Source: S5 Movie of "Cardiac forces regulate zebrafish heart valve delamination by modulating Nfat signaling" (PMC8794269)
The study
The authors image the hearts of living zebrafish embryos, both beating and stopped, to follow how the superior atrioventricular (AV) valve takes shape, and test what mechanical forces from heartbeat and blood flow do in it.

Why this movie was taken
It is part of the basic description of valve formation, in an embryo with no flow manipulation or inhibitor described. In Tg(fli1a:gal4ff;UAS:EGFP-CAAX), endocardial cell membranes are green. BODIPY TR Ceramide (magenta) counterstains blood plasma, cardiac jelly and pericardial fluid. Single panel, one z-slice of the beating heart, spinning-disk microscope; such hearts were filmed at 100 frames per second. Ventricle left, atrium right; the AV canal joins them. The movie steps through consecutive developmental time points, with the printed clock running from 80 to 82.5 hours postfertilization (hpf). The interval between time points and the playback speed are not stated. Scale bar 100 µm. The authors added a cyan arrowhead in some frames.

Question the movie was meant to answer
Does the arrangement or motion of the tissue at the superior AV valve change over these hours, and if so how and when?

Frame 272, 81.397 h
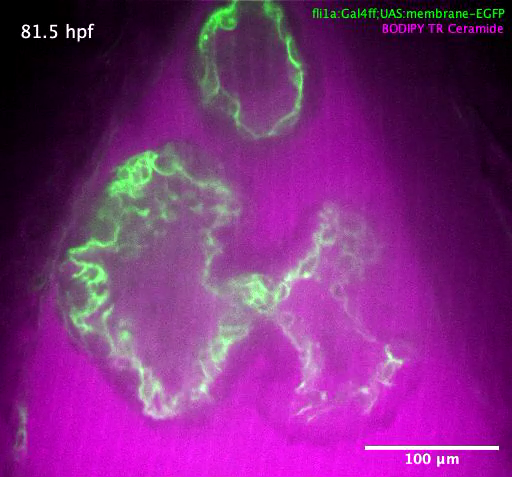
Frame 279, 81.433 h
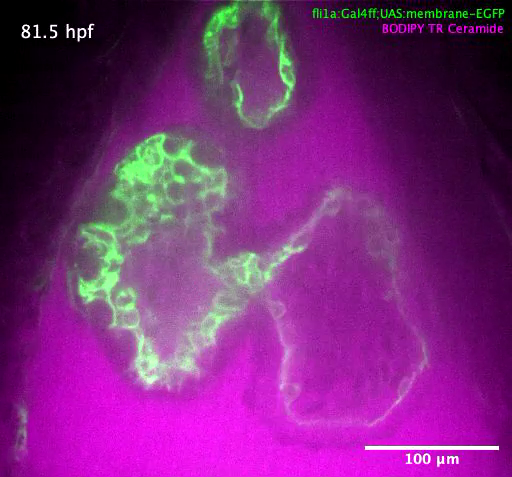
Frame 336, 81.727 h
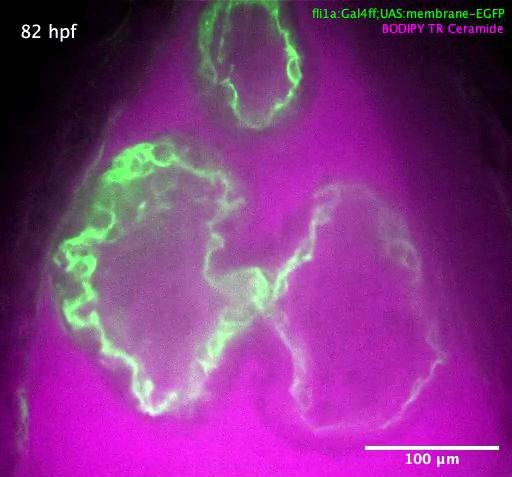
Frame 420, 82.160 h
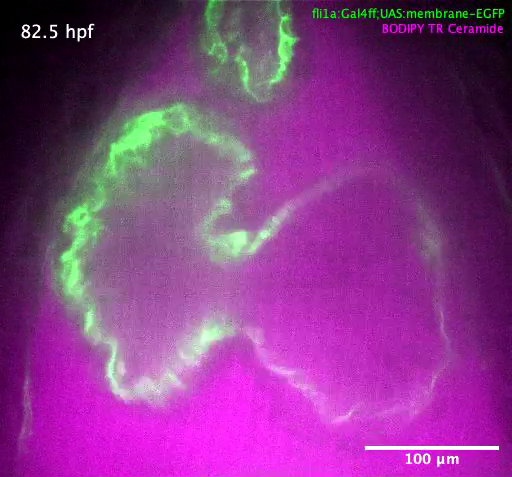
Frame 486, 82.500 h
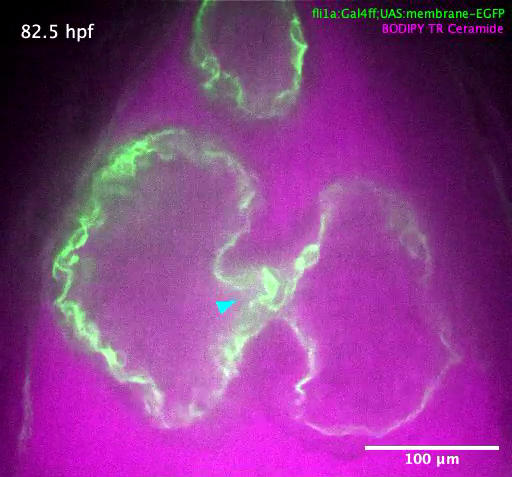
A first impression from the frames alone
Cell layer and canal wall part in every ejection and come back together at every opening, so the split may grow by cyclic peeling. Seen: at 81.5 hpf a weakly labelled cleft shows in later ejection (near frame 278). At 82 hpf it is larger and already prominent in early ejection (frames 333-336). At 82.5 hpf a thin atrial-side crescent stands off the wall lining (frames 416 and 472). The space vanishes whenever the canal opens (frames 402, 420 and 458). The mouth faces the ventricle and the attachment is at the atrial end, so the split appears to begin on the side loaded by ventricular pressure. Known: delamination is the described route for this valve. Inference: thousands of load cycles per hour could extend a peel front by mechanical fatigue, with matrix or adhesion loss weakening the interface first. The cleft starting small and late in ejection, then showing earlier and wider, suits a loosening interface. A programmed cell rearrangement that pressure merely reveals would look similar.

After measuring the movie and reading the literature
Heart valve layers part with each beat
In one zebrafish embryo, a new valve flap gaped from the heart wall in all 12 beats checked after it first split and folded flat each time the canal opened; the authors already report this gap, and the movie cannot show whether repeated beating peels the flap loose.

The key test for peeling, split depth against beat number with a 3D view, cannot be run on this movie, and the one ordering that favoured it did not hold. The arrowheads begin seven to eight frames before opening at all three time points, so the gap does not clearly appear earlier in the beat with age. My width measures failed too: one line crossed cardiac jelly and the dip score could not tell unsplit from split stages.

What is seen is simpler. In one embryo and one slice, the valve goes from a solid cushion to a flap with a ventricle-facing pocket. At matched phase the space is visible in 12 of 12 beats from 81.5 to 82.5 hpf, not visible in the 12 matching opening frames, and not distinct in 6 of 6 beats at 80.5-81 hpf. The scoring was by eye, with arrowheads in view. The beats are separate recordings, and the pocket shows while the ventricle is contracted. The gape recurs in four of four split-valve movies and is missing in two of two unsplit embryos.

The paper already reports this. It says the layers separate during each heartbeat and shows this series in S2C.

The cause is untested here. Closing at opening need not mean re-adhesion: in stopped hearts split valves fold until the layers touch. A loose flap moved by pressure after adhesion is released is enough to explain the movie. Heartbeat is needed, since beads and BDM stop splitting. Cycle number alone is not sufficient, since gata1 mutants with apparently unaffected heart rate split in 3 of 18 against 12 of 13 controls. Evidence also goes against a pure signalling clock: with Nfat blocked by FK506, 25 of 25 valves split on time, and klf2 is raised in the delayed gata1 mutants. Load-driven peeling therefore stays possible but unsupported.

Beat rate appears to rise from about 235 to 322 per minute across the movie, so load history was not steady. By eye the printed clock runs half an hour later than S2C, and the scale bar looks about twofold too large.

Verdict: a real, published beat-by-beat gap; peeling cannot be judged. The deciding test is 3D imaging every few minutes while load or pacing is changed and adhesion markers are followed.

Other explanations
1) Cyclic peeling or fatigue drives the split (~15%). Seen: mouth faces the ventricle. For: splitting needs the heartbeat; normal timing under FK506 leaves direct load open; authors cannot rule out pressure or stretch. Against: gata1 mutants, heart rate stated as apparently unaffected, split in 3/18 versus 12/13 controls at 80 hpf, so cycle number alone is not sufficient; 12/15 of the late ones split by 98 hpf, which would also fit slower peeling under altered load; no phase advance in arrowheads. Missing: pacing, beat count, 3D front. 
2) A klf2-dependent or other non-Nfat timer (part of the main account). For: klf2-/- about 53% split versus 84% in double heterozygotes, read from the graph, with normal heart rate at 80 hpf. Against: klf2 is raised, not lowered, in delayed gata1 mutants. 
3) Slice or focus shift creates the cleft (~10%; likely alters its apparent size). Against: repeats within each time point and in other embryos; S2C' was drawn using the z-stack. 
4) The gap was present before 81.5 on the movie clock but hidden (~10%). Against: 0/6 earlier beats show it, but in a different focus. 
5) The dark space between crescent and atrial lining as the split: rejected; it is on the cardiac-jelly side by the hinge cell marked in S2C'.

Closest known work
PMC8794269 (source, opened) is nearest: same embryo, same gap, force dependence; it credits adhesion remodelling and signalling, not peeling. New: only the 12/12 beat count and the clock, scale-bar and phase cautions. 
PMC13025464 (2026 review, passages opened): defines tissue-level delamination, favours shear stress, calls forces coupled, asks for strain and stress models of AV valves. 
PMC4894956 (passages opened): flow, klf2a and fibronectin in the earlier layering step. 
PMC11095463 and PMC8779957: search results only.

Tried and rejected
Looped-beat artefact: rejected. Horizontal profile through the bright band: crosses cardiac jelly and shows a lining gap at 80.5-81 too. Vertical cleft-dip score: did not discriminate. 'Opens earlier with age': not borne out by arrowheads. Searches for fatigue, peeling and Ebstein mechanism gave mostly engineering or clinical papers.

